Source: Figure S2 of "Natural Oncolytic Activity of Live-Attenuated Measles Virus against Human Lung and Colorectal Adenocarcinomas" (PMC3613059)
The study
The authors expose human lung and colorectal adenocarcinoma cell lines to the live-attenuated Schwarz vaccine strain of measles virus, in culture and as tumours in nude mice, and test how the cells respond.

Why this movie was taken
It follows infection over time in one lung line, A549. Cells received measles virus carrying EGFP (MOI 1.0) for 2 h at 37°C, then fresh medium that was not renewed. Single panel: bright field (grey) merged with fluorescence (green). Green is EGFP made from the virus, so it reports infected cells. Images were taken every 15 min for 72 h. The text gives the clock as days:hours:minutes, but the printed clock has only two fields (00:00 in the first frame, 22:30 in the last); it may be hours:minutes restarting each day, so total elapsed time is unsure. No scale bar is visible.

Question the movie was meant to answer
Does green signal appear in the culture, when and where, and how do the shape, number and contacts of green and non-green cells change over time?

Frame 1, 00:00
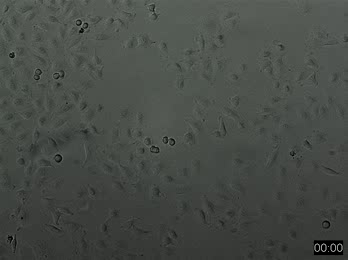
These are A549 cells, a human lung adenocarcinoma line, just exposed to the Schwarz vaccine strain of measles virus. From other work, vaccine strains enter such cells mainly through CD46: the viral H protein binds the receptor and F fuses the envelope with the plasma membrane. The viral polymerase then transcribes the RNA genome in the cytoplasm, so EGFP reports viral gene expression rather than mere attachment. Later, H and F on an infected cell's surface can fuse it with its neighbours into a multinucleated syncytium, letting infection spread by contact. The movie tests whether that happens here, and whether infected cells survive, fuse or die.

At this point the culture looks like a healthy, growing population with no detectable EGFP, as expected if viral proteins have not yet accumulated. Most cells are flat and spread, some elongated with thin processes, and they form a denser patch on one side with open substrate elsewhere, so both contact-rich and isolated cells can be followed. Several rounded cells sit in touching pairs, probably daughters just after division, and single smooth spheres are probably mitotic. A few small, dark, irregular bodies may be dying cells; this early, virus is an unlikely cause. No syncytium is evident.

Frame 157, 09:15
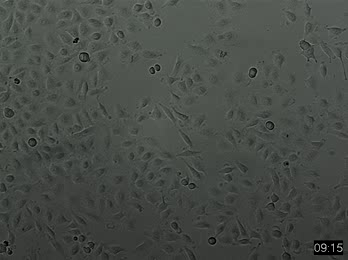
The A549 cells are still proliferating and moving, with no detectable EGFP. Incoming virus has not yet blocked the cell cycle across the population, though without an uninfected control a mild slowing would be missed. Different cells keep rounding up, then giving way to touching pairs, and the culture is visibly denser. Near the dense patch's border, three rounded cells are followed by a cluster of small, spread cells, probably their daughters. One large rounded cell now shows a central bar, probably a metaphase plate. Elongated, polarised cells extend into the open substrate and partly fill the central gap, probably by actin-driven crawling plus division.

The missing EGFP fits the lag of entry, primary transcription, protein accumulation and fluorophore maturation; in other cell lines, measles reporters often need about 12–24 h. Weak signal below detection is also possible. Two dark, irregular bodies in the dense patch never respread, supporting early, probably virus-independent death. No syncytium is evident.

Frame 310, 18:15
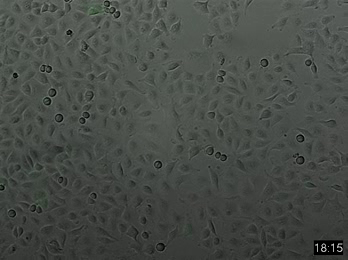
The virus has now begun detectable gene expression in a few A549 cells. EGFP emerges faintly by about 16:30 and is clearer by 18:15, in one area beside rounded cells at the edge of the dense patch, another deeper within it and a weaker one elsewhere; a small rounded cell also appears positive. This is probably when viral transcription and genome replication have built up enough EGFP to see. The scattered sites suggest separate primary infections rather than spread from one focus. At MOI 1.0 more cells should have received virus, so the rest may be slower, below detection, or restricting it, perhaps through interferon.

The broad, diffuse signals could be flat single cells or small early syncytia; boundaries are too faint to decide. EGFP-negative cells still dominate and keep dividing, with many rounded cells and pairs, and the central gap is largely filled. The earlier cell with a central bar gave way to a rounded cluster, supporting mitosis. Widespread virus-induced death is not evident.

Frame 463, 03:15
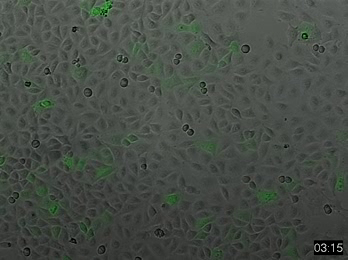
The A549 culture has moved from a few detectable infections to many, and the first infected cells are already collapsing. The clock passes midnight without a break in the series, so this is about 27 h. EGFP appears at scattered sites across the monolayer, then brightens within many of them, which fits independent infections from the inoculum amplifying at different rates; contact spread could contribute to the clusters, but separate entry would look similar.

In the sparse region, one flat cell becomes faintly positive by about 20:45, pulls in by 23:30 and is a compact, lobed, EGFP-containing body from midnight on, beside a positive neighbour that stays spread. Less than three hours thus separate detectable expression from collapse. The brightest early group follows: part of it is smooth at 01:45 and blebbed by about 02:15.

Infection does not immediately stop division: in the dense patch a faintly positive flat cell rounds up around 01:30, then gives way to two adjacent EGFP-positive cells, probably daughters sharing the virus-derived protein. Some broad, granular patches could be small syncytia, but nuclei and boundaries are unresolved. EGFP-negative cells still dominate and divide.

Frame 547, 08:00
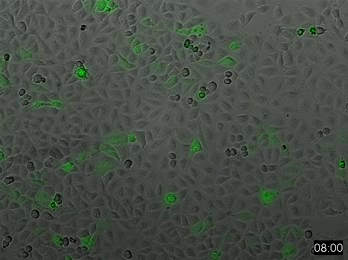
Infected A549 cells are now moving from viral gene expression into collapse. In the upper dense patch, a flat positive cell brightens, contracts into a large smooth mound by about 05:30, then is a lumpy body by 08:00. Elsewhere in the upper half, another positive cell is flat at 04:00, knobbly by about 04:30 and in compact, EGFP-containing bodies by 06:30–08:00. In the sparse region, the neighbour of the first collapsed cell stays spread until about 05:00, then collapses too. Retained EGFP argues against early membrane rupture, so the blebbing looks apoptotic, but no death marker was used. In other A549 cultures infected with a related vaccine strain, death was not blocked by a pan-caspase inhibitor (PMC4116530), so caspases need not drive it. Compaction also concentrates EGFP, so brightening need not mean faster synthesis.

Division may be followed by poor respreading in infected cells: one of two adjacent positive cells, probably the earlier daughters, becomes compact while the other spreads, and a member of another pair stays rounded. Neither has fragmented, so death is not shown.

The top group I read as dying still has a broad bright area, so probably only part of it died. EGFP-negative cells still dominate and divide, and no unmistakable syncytium has formed.

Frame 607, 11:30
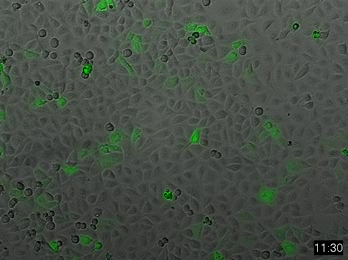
Infected A549 cells are taking different courses: some collapse, while others stay attached and mobile. In the lower centre, one positive cell stays smooth until 09:45, is knobbly by 10:15 and remains a cluster of EGFP-rich blebs at 11:30. Such a fast switch after hours of steady expression suggests a threshold, probably ending in actomyosin contraction; whether caspases trigger it is not tested here. The upper knobbly cell blebs more slowly and shrinks to a compact body.

Rounding or a ruffled outline alone does not mean death, however. A small compact positive cell in the central cluster becomes ruffled around 09:15, then spreads into an oval. The rounded member of the pair I noted earlier also seems to flatten, so it was probably a respreading daughter. Another bright cell elongates and keeps a trailing process, suggesting a working cytoskeleton.

EGFP-negative cells still dominate; two rounded near the centre at 09:45 give way to pairs by 10:15. Broad positive patches persist, but fusion remains unproven.

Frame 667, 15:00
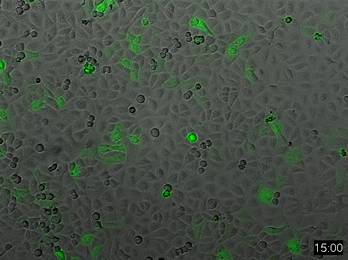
Infected A549 cells continue to lose adhesion one by one rather than in a wave. The bright cell I noted for its trailing process is still elongated at 12:00, but by 12:45 it has retracted into a smooth sphere and stays rounded to 15:00. EGFP-negative neighbours rounded at 12:45 have become pairs by 13:15, so this is probably mitotic delay or early death rather than normal division. In the right-hand cluster, one positive cell is knobbly by 13:15 and shrinks to a dark remnant, while its positive neighbour elongates, showing that contact with a dying cell need not kill promptly.

Some EGFP-negative cells now seem to die too: one turns ragged at 13:45, then condenses. Undetected infection, released cytokines or ordinary turnover could each explain this.

Elsewhere, an elongated positive cell gives way to two adjacent positive bodies by 13:45, probably by division, though its rounding is not clearly seen. The broad positive patches persist without visibly engulfing neighbours, so fusion remains unproven.

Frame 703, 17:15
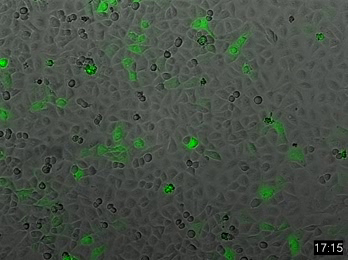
Some infected A549 cells recover from rounding while others go on to die, so rounding alone does not commit a cell to death. The bright sphere I called delayed mitosis or early death elongates by 15:45 and is spread and angular by 16:30, so early death now looks wrong. No positive sister is visible, so this may be a reversible loss of adhesion or a mitosis that exited without dividing. The EGFP-negative rounded body beside it is unlikely to be a daughter, which should inherit EGFP.

Within the broad central positive patch, a rounded cell at 15:30 becomes a pair by 15:45, then flattens, leaving new internal boundaries by 16:30. This looks like ordinary cytokinesis and weakens a single-syncytium reading, although an overlying negative cell could have divided.

Elsewhere, a compact positive cell turns ragged by 16:45, and the lower central blebbed cell never respreads, both favouring apoptosis. EGFP-negative cells still dominate, and large rounded ones near the centre give way to pairs.

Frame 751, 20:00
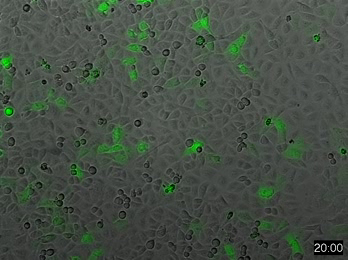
An infected A549 cell now appears to fuse with its neighbour, the contact spread expected of measles virus. On the right, a broad positive cell keeps its area until 19:45; by 20:00 EGFP fills an adjoining cell-sized area that had none, while the first cell dims by about a quarter and the summed signal rises by under a tenth. Sharing this abrupt fits soluble EGFP mixing through a pore opened by viral H and F, rather than new expression, which builds over hours. Sudden spreading of one cell is a weaker alternative; nuclei are unresolved.

Some dying infected cells seem to lose their membrane barrier, as expected when uncleared remains pass into secondary necrosis. In the upper-left cluster, a positive body that has been blebbed since about 08:00 holds its EGFP until 19:45. By 20:00 most of the signal is gone and only faint, scattered material remains, about 12 h after blebbing, although drifting fragments could contribute.

At the left edge, a positive cell stays spread until 19:00 and is a smooth, bright sphere by 19:30, either entering mitosis or starting to detach. A faintly positive pair stays round throughout, while many EGFP-negative pairs flatten, so its respreading may be impaired. A cell overlapping a positive neighbour shows a central bar at 19:30 and is a pair by 20:00, probably a division.

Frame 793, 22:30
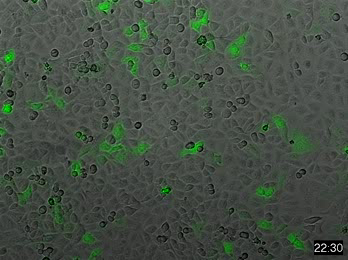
The fused A549 patch on the right seems to take in a second neighbour. After the first merging its EGFP evens out, then between 22:15 and 22:30 signal appears abruptly in another adjoining area while the core dims slightly. The patch now covers about half as much area again as the original cell did at 19:45. A syncytium carrying H and F over its surface could keep fusing, though membranes and nuclei are unresolved.

Dead infected cells lose their EGFP while their remains stay in place, which strengthens the case for late membrane leakage. In the sparse right-hand region, a compact positive body is bright at 20:00, fades gradually, and by 22:30 is dark where it sat. Drift out of focus explains this poorly. Loss of new synthesis, proteolysis or acid quenching could contribute.

The bright sphere at the left edge loses its smooth outline by about 21:00 and is slightly larger and irregular by 22:30, without blebs or a clear positive sister, so it may be respreading slowly. The faintly positive pair is still round, whereas EGFP-negative cells keep rounding and forming pairs.

At about 46.5 h, if the clock passed one midnight, infection is still restricted to scattered cells in a dense, proliferating monolayer, so fusion is local while single-cell collapse is more widespread.

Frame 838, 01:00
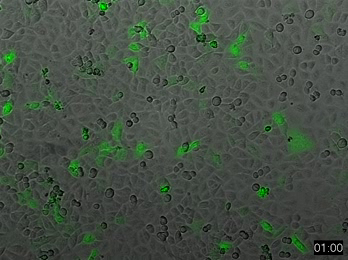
Infected A549 cells continue to collapse singly while uninfected-looking neighbours divide. In the lower right, a positive cell stays spread until 23:45 and is a cluster of EGFP-containing blebs by 00:15. On the left, a diffuse positive cell contracts by 23:45 and is heavily blebbed by 01:00; beside an older blebbed body near the top, another flat cell has become lumpy by 23:00. Each switch follows hours of expression, again fitting a threshold for death, although adjacency in the last case permits a local death signal.

The fused patch on the right does not collapse. Its newest part brightens toward the level of the core, as expected if virus-made protein is mixing through a shared cytoplasm.

EGFP-negative division remains quick: a central cell with a metaphase-like bar at 22:30 is a pair by 23:00 and largely flattened by 00:15. Nearby, a small rounded cell becomes faintly positive around 23:00, perhaps late viral expression or signal concentrated by rounding.

The left-edge cell that had rounded is now elongated against the substrate, so its rounding was at least partly reversible. The clock has passed midnight again, so this is about 49 h.

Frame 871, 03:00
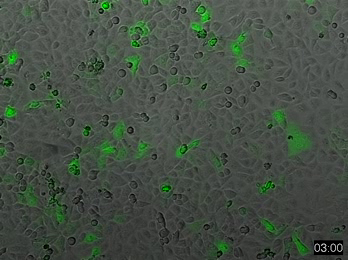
Infected A549 cells are still dying one at a time, each switching within about half an hour. At the left edge, a faint, diffusely positive cell stays flat until about 02:30 and is a dark, blebbed EGFP-containing body by 03:00. Low EGFP therefore does not mean safety, so reporter level seems a poor guide to when death starts. Near the top, a brighter flat cell contracts into a compact body around 02:30.

Some deaths are neighbours: beside an older blebbed body on the left, a faintly positive cell rounds by 02:15 and darkens by 02:30. Shared timing of infection or a local death signal could explain this. Nearby, an EGFP-negative cell is ragged at 01:30, then stays condensed to 03:00, so undetected infection or bystander death remains possible.

EGFP-negative proliferation continues: one left-hand cell is a sphere at 01:30–01:45, a pair by 02:00 and flattening by 02:30. The fused patch on the right stays spread and barely enlarges, but its total EGFP rises by about a fifth, so it is probably still expressing viral genes.

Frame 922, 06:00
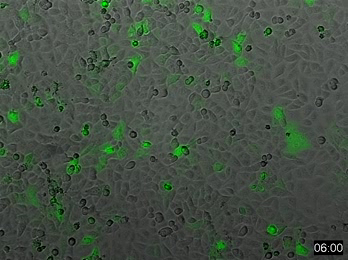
Death is now running through a small group of touching A549 cells, so it is locally clustered here though still staggered. On the left, beside the older blebbed body, the faintly positive cell that had rounded and darkened breaks into blebs by 04:00, supporting my reading of it as dying. Its elongated positive neighbour is spread at 03:00, compact by 03:30, then lobed and fragmented by 05:00. An apparently EGFP-negative rounded cell alongside turns ragged by about 05:00. Shared infection, a local death signal or low undetected EGFP would all fit.

The blebbed cluster in the lower right keeps its EGFP until 05:30, then leaves faint, separated remnants by 06:00, again suggesting late membrane leakage or dispersal. Below it, an elongated positive cell rounds by about 05:00 and another shortens; neither has an outcome yet. Near the top, a previously negative-looking cell becomes EGFP-positive as it rounds, then ragged by 06:00, perhaps partly because rounding concentrates weak signal.

EGFP-negative division stays brisk: a left-hand sphere at 04:30 is a pair by 05:00 and flattening by 06:00. Broad positive patches do not visibly expand.

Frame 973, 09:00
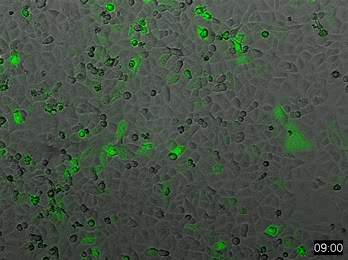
Collapse now reaches several dim, flat A549 cells, strengthening the view that reporter level does not set the time of death. At the upper left, a faintly positive cell contracts into a compact body by about 07:00. Two more follow on the lower left: one compacts by 07:45, the other becomes granular by 08:30, and both are knobbly by 09:00. Loss of adhesion with blebbing looks apoptotic, probably near the end of a long infection. The shortened lower-right cell also collapses by about 07:45, but its rounded companion stays attached within a spread outline.

The blebbed body below the centre, which collapsed at about 10:15 the day before, becomes smoother and keeps its EGFP until about 08:30, then is dim by 09:00. It thus held soluble protein for some 22 h before an abrupt loss, again suggesting late leakage. An EGFP-negative rounded cell on the left turns ragged by 06:30 and shrinks, so undetected infection or bystander death remains possible.

Contact with infection does not prevent division: an EGFP-negative cell touching a bright one rounds by 06:30, pairs by 07:15 and is largely flattened by 07:45. The fused right-hand patch stays spread without taking in further neighbours.

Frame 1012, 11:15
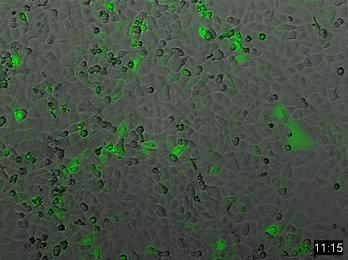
Death continues cell by cell, and already dead A549 cells now come apart. On the left, the touching blebbed remains separate into two EGFP-retaining groups by about 10:15, as expected when apoptotic bodies lose cohesion and go uncleared. Near the top, compact positive cells become clusters of EGFP-rich blebs by 11:15. In the left-central group, a dark positive body appears by 10:15 and turns ragged, then its bright neighbour contracts by 11:15, again allowing shared infection timing or a local death signal.

Blebbing is not always final: one ragged positive body is a smooth oval by 10:15 and stays so. Bleb retraction, or swelling before rupture, could explain this; it has not respread, so recovery is unproven.

Close by, an EGFP-negative sphere at 09:00 is a pair by 09:15 and partly flattened by 11:15, so neighbouring infection and debris do not stop division. The broad right-hand patch neither expands nor collapses.

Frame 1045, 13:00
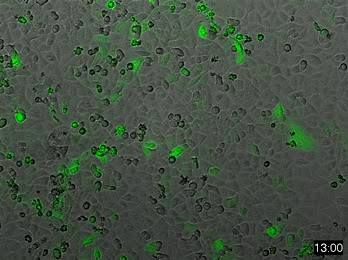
Apoptosis-like collapse is now running through the left-central group of touching infected A549 cells. A flat, elongated positive cell is still spread at 11:30, compact by 12:00 and a cluster of EGFP-rich blebs by 12:15, the same fast switch seen elsewhere. Its bright neighbours pack into lobed bodies beside it, and a dimmer flat cell just below largely loses its spread signal by 13:00, so local signalling or shared infection timing both remain possible.

Several apparently EGFP-negative or very dim cells also become ragged, dark bodies around the centre. Undetected infection, interferon or TNF-family signals, or exhaustion of the unrenewed medium could contribute.

Near the top, a lumpy positive body becomes a smooth sphere by 12:15, while the earlier smooth oval still has not respread; swelling toward secondary necrosis now seems likelier than recovery, though neither has leaked its EGFP. Proliferation continues: an EGFP-negative pair on the right flattens, and new spheres appear. The broad right-hand patch persists without growing.

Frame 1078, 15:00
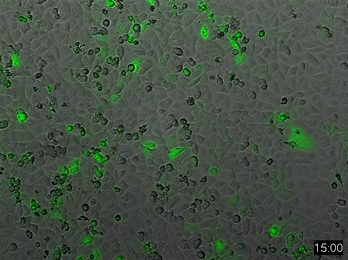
Infected A549 cells keep crossing the same abrupt threshold, now right beside the fused right-hand patch. A positive cell there is still spread at 13:45, rounded by 14:00 and a ragged, EGFP-containing body by 14:45–15:00, probably dying. The patch itself neither collapses with it nor expands, so this neighbour had probably not joined the shared cytoplasm despite long contact.

Near the centre, an apparently EGFP-negative or very dim cell pulls in to a star shape by 14:00, probably on retraction fibres, and is a compact blebbed body by 14:15. Its faintly positive neighbour stays elongated, so any local death signal does not act uniformly; undetected infection remains possible.

Left of centre, the elongated cell that blebbed at 12:15 loses most of its EGFP between about 13:15 and 14:00 while its remains stay. Membrane leakage thus follows blebbing by under two hours here, far sooner than in the lower-central body that held EGFP for about 22 h. The smooth positive oval neither respreads nor leaks. Division continues: an EGFP-negative sphere becomes a pair by 13:30 and flattens by about 14:45.

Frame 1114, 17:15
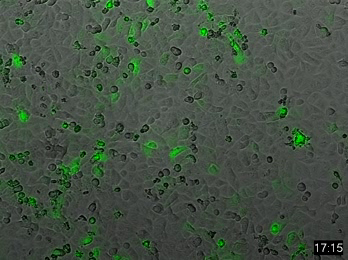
The fused right-hand patch collapses as a unit, as expected of one shared cytoplasm. It is still spread at 15:15, pulls inward by 15:30, and by 15:45–16:00 is one compact, intensely EGFP-positive mass ringed by blebs, covering less than half its earlier area and far larger than neighbouring dying cells. Such coordinated contraction fits actomyosin acting through a syncytium, consistent with the abrupt EGFP sharing at 20:00 and 22:30 two evenings into infection, after which the patch nearly doubled in area. It survived about 20 h after that first merging, so fusion did not kill at once; nuclei remain unresolved. The brightening partly reflects compaction, and retained EGFP argues against rupture so far.

The adjacent ragged positive body smooths by 17:15 without respreading, perhaps swelling. Near the top, an elongated positive cell rounds by 15:30 and stays round without dividing, so detachment or early death is likelier than normal mitosis.

EGFP-negative cells still divide: one sphere at 16:30–16:45 is a pair by 17:15.

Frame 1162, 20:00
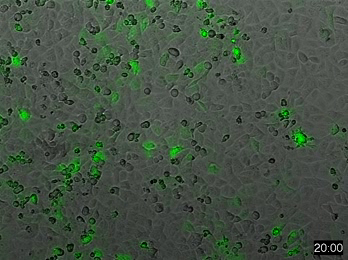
Rounding in infected A549 cells can now resolve into fragmentation. In the upper centre, the smooth positive oval that had neither respread nor leaked since mid-morning is still smooth at 17:45, ragged by 18:00 and a cluster of EGFP-containing bodies by 18:30, so it was dying slowly rather than recovering. By contrast, the cell nearer the top that rounded at 15:30 stays one bright, compact sphere to 20:00; several hours of rounding without division favours detachment over mitosis. In the lower right, the rounded companion still within its spread outline contracts and becomes knobbly by about 18:45. The bright elongated cell near the centre, long stable, starts to contract and roughen by 20:00; its outcome is open.

The collapsed giant mass does not respread and keeps its EGFP through 20:00, with thin processes still radiating from it, probably retraction fibres. It therefore seems not to have ruptured about four hours after contraction. The smaller body beside it, which I thought might be swelling, becomes lobed again instead. A blebbed body in the upper right loses nearly all its EGFP between 17:15 and 17:45 while its remains stay, fitting abrupt membrane leakage.

Division continues: a central EGFP-negative sphere at 17:45 is a pair by 18:00 and largely flattened by 18:30.

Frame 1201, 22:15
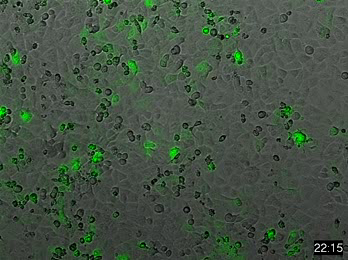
A third day of infection, about 70 h if the clock has passed two midnights, still ends A549 cells singly. Below and right of the centre, a long-flat, faintly positive cell draws in to an oval by 20:45, holds that shape to 21:45 and is a dark, ragged EGFP-containing body by 22:15. Detachment thus precedes blebbing by about an hour, slower than many earlier switches. In the lower right, the companion that contracted at about 18:45 separates into larger EGFP-rich lobes by 21:00, favouring death over recovery.

The collapsed giant mass keeps strong EGFP about 6.5 h after contracting, so gross rupture remains unlikely. The smaller body beside it loosens into dimmer lobes, suggesting fragmentation, perhaps with leakage. The roughened bright cell near the centre stays compact but has not clearly fragmented.

EGFP-negative cells still divide: an upper-right pair flattens, and new smooth spheres, probably mitotic, appear nearby.

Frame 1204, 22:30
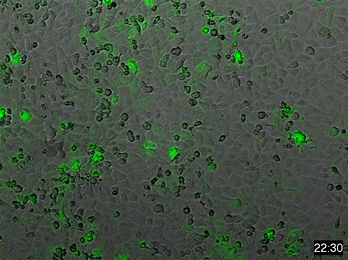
A549 cells that look uninfected are still completing division at the end of this series, about 70.5 h in if the clock has passed midnight twice. On the left, a rounded EGFP-negative cell close to a bright positive one becomes two touching bodies within 15 min, and a smooth sphere in the upper right does the same. Both are probably cytokinesis, so neither nearby infection nor the unrenewed medium has stopped proliferation.

Infected cells change little in this short step. The collapsed giant mass keeps strong EGFP almost 7 h after contracting, so it has probably not ruptured. Together with the earlier abrupt sharing of EGFP, its contraction as one body fits a small syncytium.

Overall, EGFP marks scattered cells rather than a spreading front, and fusion is clear at only one site. Some infected cells divide or stay attached, while many cross an abrupt, apoptosis-like threshold at different times. This suggests heterogeneous viral amplification and host responses, with virus release and antiviral restriction not directly tested.

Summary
Measles virus turns infected A549 cells into producers of viral proteins and EGFP, and these cells then follow different courses. The clock passes midnight twice, so the series spans about 70.5 h. No EGFP is detectable until about 16:00–16:30, while the cells divide and close the gaps in the monolayer. EGFP then appears at scattered sites, is widespread but in a minority by 35.5 h (11:30, second day), and its area grows about 2.5-fold more by the end. The scatter and uneven onset suggest independent infections amplifying at different rates.

Some infected cells divide or respread after rounding. Many others contract and bleb, often within about half an hour after hours of expression, which looks apoptotic. The first collapses at about 23:30–24:00; deaths stay staggered and accumulate from about 49 to 70 h, sometimes in groups of touching cells. At one site fusion is likely: on the right, EGFP passes abruptly into one neighbouring area at about 44 h and another at 46.5 h, and the enlarged patch collapses as a unit at about 63–64 h. Some remains later lose EGFP, probably by leakage. Apparently uninfected cells keep dividing to the end, so the monolayer persists beneath many rounded and fragmented bodies.

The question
EGFP does appear: none at 00:00, first signal at about 16:30–18:15, and scattered infected cells by 11:30 (35.5 h). EGFP-positive cells change from flat to rounded to blebbed, clearest in the 13:00 (61 h) and final frames. EGFP-negative cells become denser, keep dividing and remain the majority, though some also die. Contacts mostly loosen around dying cells, while surviving neighbours stay connected and at least two contacts on the right seem to fuse.

The movie answers when, where and shape clearly, but number and contacts only partly. Cells were not counted, boundaries and nuclei are often unresolved, and no uninfected control is shown. It cannot separate contact spread from late primary infection at most sites, or prove multinucleation or apoptosis.

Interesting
The right-hand patch grows in steps. Between 19:45 and 20:00 on the second day EGFP enters an adjoining area while the first cell dims by about a quarter and the total rises by under a tenth; a second step follows at 22:15–22:30. This fits content mixing by viral fusion, and the patch then survives about 20 h before contracting. I am fairly confident of the sharing, less of the number of nuclei. Nuclear and membrane labels, with a fusion-blocking peptide, would test it. Such steps are rare here, so poor fusion may help limit spread in A549.

Dim infected cells collapse as abruptly as bright ones, as at 02:30–03:00 on the third day, and one collapses within three hours of detectable EGFP. Death may depend on innate sensing or individual thresholds more than viral protein load. In other A549 cultures infected with a related vaccine strain, a pan-caspase inhibitor did not prevent death (PMC4116530), so the blebbing may not be classical apoptosis. I am moderately sure, because compaction distorts brightness. Single-cell EGFP tracking with a caspase reporter, with and without caspase inhibition, would test it.

Dead cells hold EGFP for very different times: one loses it within two hours of blebbing, another after about 12 h and a third after about 22 h, each loss mostly taking an hour or less, while the giant mass still keeps it after almost 7 h. This suggests delayed secondary necrosis, which could release inflammatory contents. I am moderately sure. Annexin V with a membrane-impermeant DNA dye, plus HMGB1 release measurements, would test it.

